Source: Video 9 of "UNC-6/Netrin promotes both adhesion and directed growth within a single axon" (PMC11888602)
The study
The authors film single axons growing ventrally in living, levamisole-anaesthetised C. elegans larvae, and test what the secreted guidance cue UNC-6/Netrin and its receptor UNC-40/DCC do during this growth.

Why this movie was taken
It follows a growth cone of the HSN neuron together with UNC-6 in a wild-type animal; a companion movie shows an unc-40 null mutant. UNC-6 is tagged at its endogenous locus with mNeonGreen (UNC-6::mNG); a second marker labels the HSN cell membrane. The growth cones chosen had already extended into the space between the ventral sublateral nerve cord and the ventral nerve cord. Three panels, whose contents are inferred from the colours and text: left, merge (membrane magenta, UNC-6::mNG green); middle, membrane alone in grey; right, UNC-6::mNG alone in grey. Ventral is probably down, but this is not labelled. Airyscan imaging, one image every 30 s for 30 min; clock printed in minutes. Scale bar 2 µm.

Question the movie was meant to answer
How is UNC-6 distributed relative to the growth cone and its filopodia, and does this change over time?

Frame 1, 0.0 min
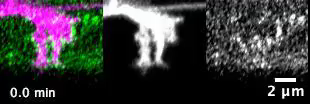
The HSN neuron is sending its axon toward the ventral nerve cord, and its growth cone already spans much of the gap below the sublateral cord. From other work, ventral cells secrete UNC-6/Netrin, a laminin-related protein that can associate with extracellular matrix. HSN detects it through UNC-40/DCC, which recruits actin regulators and biases protrusion ventrally. The open question is whether UNC-6 is simply a pre-laid pattern that the growth cone reads, or whether it becomes concentrated where the growth cone contacts it, as receptor capture would predict.

At this moment the growth cone is broad and strongly polarised, assuming ventral is down. Two stout protrusions, each roughly 3–4 µm long, reach ventrally and splay into small feet, suggesting contact with a boundary or adhesive substrate, probably near the ventral cord. Shorter projections on the far flank show that protrusion is not exclusively ventral. UNC-6::mNG is punctate but not uniform: away from HSN it is brighter in the most ventral 1–2 µm of tissue than midway up the gap, and on the far flank it rises again near the axon's level, though tissue depth could contribute. Along the growth cone's edges UNC-6 already averages about twice the nearby tissue at the same level, although many puncta lie well away from HSN. Enrichment is therefore present from the start, and the test is whether it follows the protrusions as they move.

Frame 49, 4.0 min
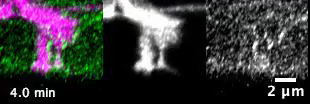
The growth cone is remodelling its protrusions rather than advancing: both feet stay at about the same ventral level, consistent with the boundary or anchorage suggested earlier. One protrusion stays broad and gathers membrane toward its foot, while its neighbour thins to a narrow stalk with a small side process along the boundary. A filopodium from the far flank lengthened ventrally within the first minute, then was withdrawn by about 2 min. Probably actin assembly and adhesion are being sustained in one protrusion while others weaken, though membrane signal cannot show actin directly.

UNC-6 stays associated with HSN, its edges remaining close to twice as bright as nearby tissue in every image while the brightest patches move. It traced an arch around the cleft between the protrusions at 0.5 min, and short streaks now line that cleft and the sloping flank. The flank streak recurs as that edge changes shape, which favours receptor capture over a fixed pattern, but UNC-6 trapped in matrix beside the membrane remains possible, and individual streaks fluctuate between images.

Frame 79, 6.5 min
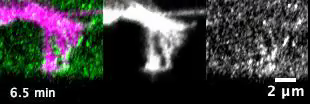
The growth cone keeps its ventral hold while reworking the membrane between and beside its two protrusions. The side process along the boundary withdrew by about 5 min, while thin membrane links joined the two feet, partly separated, and joined again, leaving a narrow window between the stalks. A short flank filopodium pointed ventrally at 5.5–6 min, then was no longer distinct by 6.5 min, either retracted or merged into the sloping edge. The thin protrusion suspected of weakening has instead survived and thickened, so slenderness did not predict loss. Probably adhesion holds the feet while actin turnover keeps testing the edges between them. The far tip, meanwhile, sends out a short filopodium near the axon's level by 6.5 min.

UNC-6 puncta dimmed somewhat along the cleft at 5 min, then brightened there and around the second foot, with a streak again on the flank. This recurrence strengthens the case for enrichment at HSN. However, the axon and growth cone shifted sideways together by about 0.7 µm between 6 and 6.5 min, probably through movement of the animal, so the accompanying UNC-6 cannot separate receptor capture from matrix-bound protein. The far tip moved about twice as far as the feet, so its extension is real outgrowth on top of that shift.

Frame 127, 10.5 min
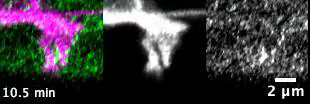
The growth cone keeps its two ventral protrusions without advancing, and the second one is now a stout process rather than a thin stalk. The membrane between their bases repeatedly fills and thins, leaving a narrow, changing cleft, while both feet stay near the same ventral level. The far tip's filopodium lasts until about 7.5 min and is withdrawn by 10 min, and a small bulge appears on the opposite flank by 10.5 min. Probably adhesion and ongoing actin assembly stabilise the pair, while weaker edges keep turning over.

UNC-6 outlined the sloping flank strongly at 7 min, weakened there by 8 min, then traced both that flank and the cleft at 9.5 min. By 10.5 min its brightest patch lies in the cleft between the feet, with a weaker streak on the flank that still averages about twice the nearby tissue. Thus the brightest sites shift along HSN's outline while the outline as a whole stays enriched, which fits capture by surface receptors, possibly UNC-40, better than a fixed pattern. But two facing membranes, or matrix trapped between them, could also concentrate UNC-6 there, so the unc-40 mutant comparison is needed.

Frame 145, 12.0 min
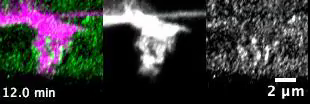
The growth cone is still reshaping its edges while its ventral hold stays at the same level. The cleft between the two protrusions, open to the ventral side at 10.5 min, is bridged near the feet by 12 min, leaving an enclosed window. A short, ventrally pointing projection becomes distinct on the sloping flank, the opposite flank's bulge is more pronounced, and a thin filopodium extends from the far tip near the axon's level. Probably local actin assembly is driving these outgrowths while adhesion holds the feet.

UNC-6 has gone from one bright patch in the cleft to several small sites. By 11.5 min two streaks bracket the second protrusion, one in the cleft and one on its outer edge, and both persist at 12 min, when puncta also lie at the window's upper end and beside the bulge. The outer streak has no facing HSN membrane, so trapping between two protrusions cannot explain all the enrichment. Receptor capture gains support, though matrix binding remains possible and the small sideways drift of axon and growth cone limits tracking of individual puncta.

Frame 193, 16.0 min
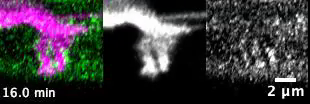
The growth cone keeps its two ventral feet at the same level but redistributes membrane around them. The bulge on the opposite flank is sharp at 12.5–13 min, blunts by 14–14.5 min, then forms again at 15–15.5 min. The feet stand apart with an open cleft at 14 min, a bridge joins them at 14.5–15 min, and the cleft is open again by 16 min. The web above the feet dims abruptly at 13.5 min, brightens again by 15–15.5 min and is dim once more at 16 min, probably because it thins and refills, though small focus changes could contribute. The far tip lengthens along the axon's level from 15 min, so outgrowth is not solely ventral.

UNC-6 gives its clearest outline yet at 12.5–13 min, tracing the cleft and the outer edge up the sloping flank, and following that edge as its step smooths out. It weakens modestly at 13.5–14.5 min, when a cleft streak remains, marks both sides again at 15 min, then concentrates around the second foot. Even at its weakest the growth cone's edge averages about twice the nearby tissue. This repeated edge tracking favours receptor capture, but flicker prevents measuring its turnover, and UNC-40 dependence remains untested here.

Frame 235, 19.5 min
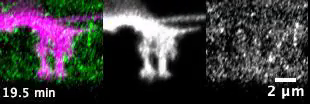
The growth cone still holds the same ventral level while its second foot changes form. That foot tapers to a point by 17–17.5 min, blunts at 18 min and is splayed again by 19.5 min, so contact can apparently narrow and re-spread without the protrusion being lost. The cleft lengthens toward the axon early on. By 19.5 min the web is brighter again, with slender stalks below it and a ventrally pointing lobe on the sloping flank. The opposite flank's bulge sharpens at 17.5–18.5 min, then shrinks by 19.5 min. The far tip hooks dorsally, shortens, then extends a thin filopodium, probably as local actin assembly switches sites.

UNC-6 marks the second protrusion's outer edge at 16.5–17 min, both its sides at 17.5–18 min, then the sloping flank and the bulge at 18.5 min. This further supports receptor capture. At 19–19.5 min that outline is about a fifth weaker than at 18 min, although membrane remains, so enrichment waxes and wanes, but the edge is still nearly twice as bright as nearby tissue and has not been lost. The thin far filopodium also has UNC-6 along it that is brighter than tissue just ventral to it, though UNC-6 is generally high at the axon's level. A line of puncta extending ventrally from that filopodium has no visible HSN membrane beside most of it, so not every streak can be assigned to HSN.

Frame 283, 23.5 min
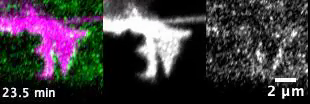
The growth cone first sends its far tip out as a long filopodium along the axon's level, then withdraws it while reshaping its ventral protrusions. The filopodium runs out of the field at 20–21.5 min, its longest extension yet, and is back to a short, stout process by 23 min. Meanwhile the ventral level does not change. A membrane bridge lies higher between the stalks from 21.5 min, but by 23.5 min the cleft is open. Over the last minute the stepped outer flank straightens and the second foot narrows to a point, turning a splayed stalk into a broad wedge, while the first protrusion thickens and its foot spreads sideways. The opposite flank's bulge sharpens to about 1.5 µm at 23 min, and a small dorsal projection grows from the axon. Probably actin assembly is filling the wedge while adhesion at its tip shrinks; an earlier narrowing of this foot was reversible. The long excursion away from the ventral direction was not maintained, whereas the ventral feet were.

UNC-6 marks the flank's step at 20–20.5 min, then both cleft and flank at 22 min, and is brighter along the long filopodium at 20 and 21–22.5 min than in tissue just ventral to it. By 23.5 min its two streaks converge along the wedge's sides. Enrichment has been re-formed along a reshaped edge, strengthening the case for receptor capture. The isolated line of puncta is gone by 20 min, whereas flank enrichment recurs.

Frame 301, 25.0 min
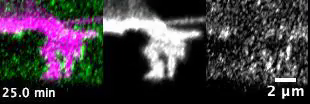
The growth cone undoes its wedge while keeping its ventral hold, so the filling in the last note was transient rather than a lasting conversion. A ventrally pointing lobe restores the step on the outer flank by 24 min and persists. Below it, the second protrusion narrows, becoming a slender, blunt-footed stalk by 25 min. The first protrusion's foot broadens, the web above dims unevenly, and the far tip thins into a slightly longer filopodium. The axon's dorsal projection fades. Probably membrane and actin are leaving the web while adhesion keeps both feet in place, although a focus change could also dim the web.

UNC-6 puncta sit at the cleft's upper end at 24 min. By 24.5 min a bright streak lines the new lobe's outer edge and remains at 25 min, alongside patches in the cleft. Enrichment following lobe formation fits receptor capture, though slight sideways drift limits tracking. Another patch lies against the axon's ventral edge, so any association may not be confined to the growth cone.

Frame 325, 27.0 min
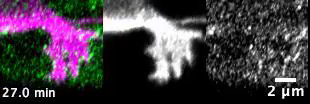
The growth cone keeps its two feet at the same ventral level while turning the outer flank's lobe into a third ventral process. The lobe sharpens through 26 min and is a distinct short spike by 26.5 min, still well short of the feet. The second protrusion widens from its base into a taper, then regains a blunt, thicker foot by 27 min as the cleft narrows. The opposite flank's bulge lengthens by 25.5 min and persists. Probably actin assembly is starting new protrusions beside adherent ones; whether this spike will reach the same boundary is unknown.

UNC-6 beads the cleft and sloping flank at 25.5 min and fades along much of that outline by 26.5 min. At 27 min a streak lies in the new notch between second foot and spike, with puncta near the bulge and far tip. This fits capture at new protrusions, but a sideways shift of about 0.5 µm between 26.5 and 27 min prevents matching individual puncta.

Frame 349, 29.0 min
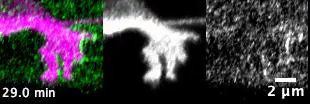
The growth cone withdraws its third ventral process before it reaches the level of the feet. The spike has a blunt end with only a faint tip by 27.5 min, is a rounded knob by 28 min, and remains a short lobe at 29 min. The two established feet stay at the same ventral level. The bridge between their stalks is lost by 28 min, leaving a cleft that then lengthens toward the axon, while the opposite flank's bulge broadens into a blunt shelf. Probably the spike lost actin support without gaining a lasting adhesion.

UNC-6 streaks the notch beside the spike at 27.5 min, then both the cleft and the lobe's outer edge at 28 min. By 29 min it traces the flank from beneath the far tip to the lobe, and the cleft down to the second foot. Enrichment thus persists on an edge that has stopped extending, so it does not simply mark outgrowth. This fits receptor capture, but continued sideways drift limits tracking of puncta.

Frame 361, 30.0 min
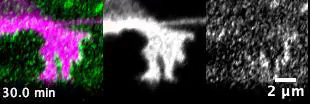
The growth cone ends the movie holding the same ventral level, having spent 30 min remodelling rather than advancing: feet and tissue edge drift together by about 1.3 µm, with no net gain of one on the other. Its upper cleft partly fills by 29.5 min and reopens to a point by 30 min, while the second foot tapers and then re-spreads slightly. The far tip shortens and blunts, the opposite flank's shelf becomes less distinct, and a small dorsal bump on the axon lasts one image. The third process remains a short lobe, probably because actin assembly there is not being stabilised by adhesion.

UNC-6 is patchy in the cleft at 29.5 min but marks the lobe and the second protrusion's outer edge. By 30 min it fills the cleft with bright patches and runs from beneath the far tip, around the lobe, toward the second foot. Across the movie, UNC-6 is therefore persistently enriched along HSN's changing edges, averaging about twice nearby tissue, while individual streaks come and go. Away from HSN it is not uniform but brighter ventrally than midway up the gap. Receptor capture is the favoured explanation. In the companion unc-40 null the same comparison shows no enrichment along the process, which supports a need for UNC-40, although that is one animal with a thinner process.

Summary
HSN steers its axon by probing tissue that contains UNC-6/Netrin. From other work, UNC-40/DCC on the axon detects this cue and biases actin-driven protrusion ventrally. Here the growth cone remodels for 30 min without ventral advance. The preparation drifts by about 1.3 µm, but two stout processes keep their feet within about 0.3 µm of the ventral edge of the tissue's UNC-6 signal in most images, probably through adhesion. Around them, the growth cone continually rebuilds its edges. The cleft between the processes is bridged at 12 and 14.5–15 min, reopens by 16 min, and is bridged again from 21.5 to about 23 min. The second foot tapers at 17–17.5 min, re-spreads by 19.5 min, becomes part of a wedge at 23.5 min and is a slender stalk at 25 min. A third spike forms at 26.5 min but rounds up by 28 min. The far tip extends a filopodium near the axon's level that runs out of the field at 20–21.5 min, is a stub by 23 min, lengthens again at 24.5–25 min and shortens by 30 min. UNC-6 stays enriched along the changing edges throughout, while single streaks brighten, fade and return, consistent with local capture of the cue by HSN.

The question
The movie answers the first part well. Along the growth cone's edges UNC-6 averages about twice the nearby tissue at the same level (1.6- to 2.9-fold), and this holds in all 61 images. It lines the cleft, the outer flank and, more weakly, the opposite flank. The wider tissue is not uniform: away from HSN, UNC-6 is roughly twice as bright in a band next to the ventral edge as midway up the gap, and rises again near the axon's level, though tissue depth could contribute. What changes over time is the pattern within the enrichment: a bright cleft patch at 10.5 min, a clear outline at 12.5–13 min, a weaker but persistent outline at 19–20.5 and 26–26.5 min, and bright cleft and flank at 30 min. The long filopodium also carries UNC-6 in most images, but the axon-level band confounds this.

In the companion unc-40 null, the edge averages 0.9 times nearby tissue and never exceeds displaced outlines, although the ventral UNC-6 band is present. UNC-40 is therefore probably needed for the enrichment, but this compares one animal of each genotype, and the mutant process is a single thin spike. A band along the axon's ventral edge occurs in both, so it need not reflect capture by UNC-40. Noise, drift and 30 s sampling prevent tracking of puncta, and UNC-40-dependent binding through matrix remains possible.

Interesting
1. The two feet keep their ventral level and repeatedly splay, while the spike, which ends almost 2 µm short of that level, is withdrawn. The feet may anchor at a physical boundary, and two processes may be more than HSN needs: it is known to send several short ventral neurites and retract all but one [PMC2916846]. I am fairly sure of the stall, unsure of its cause, because the feet end where tissue signal ends and could continue outside the imaged volume. Deeper stacks with basement membrane, ventral cord and adhesion markers, then disrupting integrin, would test this.

2. UNC-6 along the outer edge is weaker when the third spike is distinct at 26.5 min than when it has rounded up at 28 min, and remains along the lobe at 29 min. Cue accumulation may therefore not be sufficient to sustain outgrowth; downstream actin assembly or adhesion may be limiting. Confidence is moderate, from one event. Imaging UNC-6, UNC-40 and F-actin together over many protrusions would show which predicts survival.

3. UNC-6 is as bright along the outer flank, which has no facing HSN membrane, as in the cleft. Trapping between two membranes is thus not needed to explain it. I am fairly sure of this average. An inert secreted fluorescent protein would test residual trapping, and HSN-specific UNC-40 removal would test whether capture is cell-autonomous.

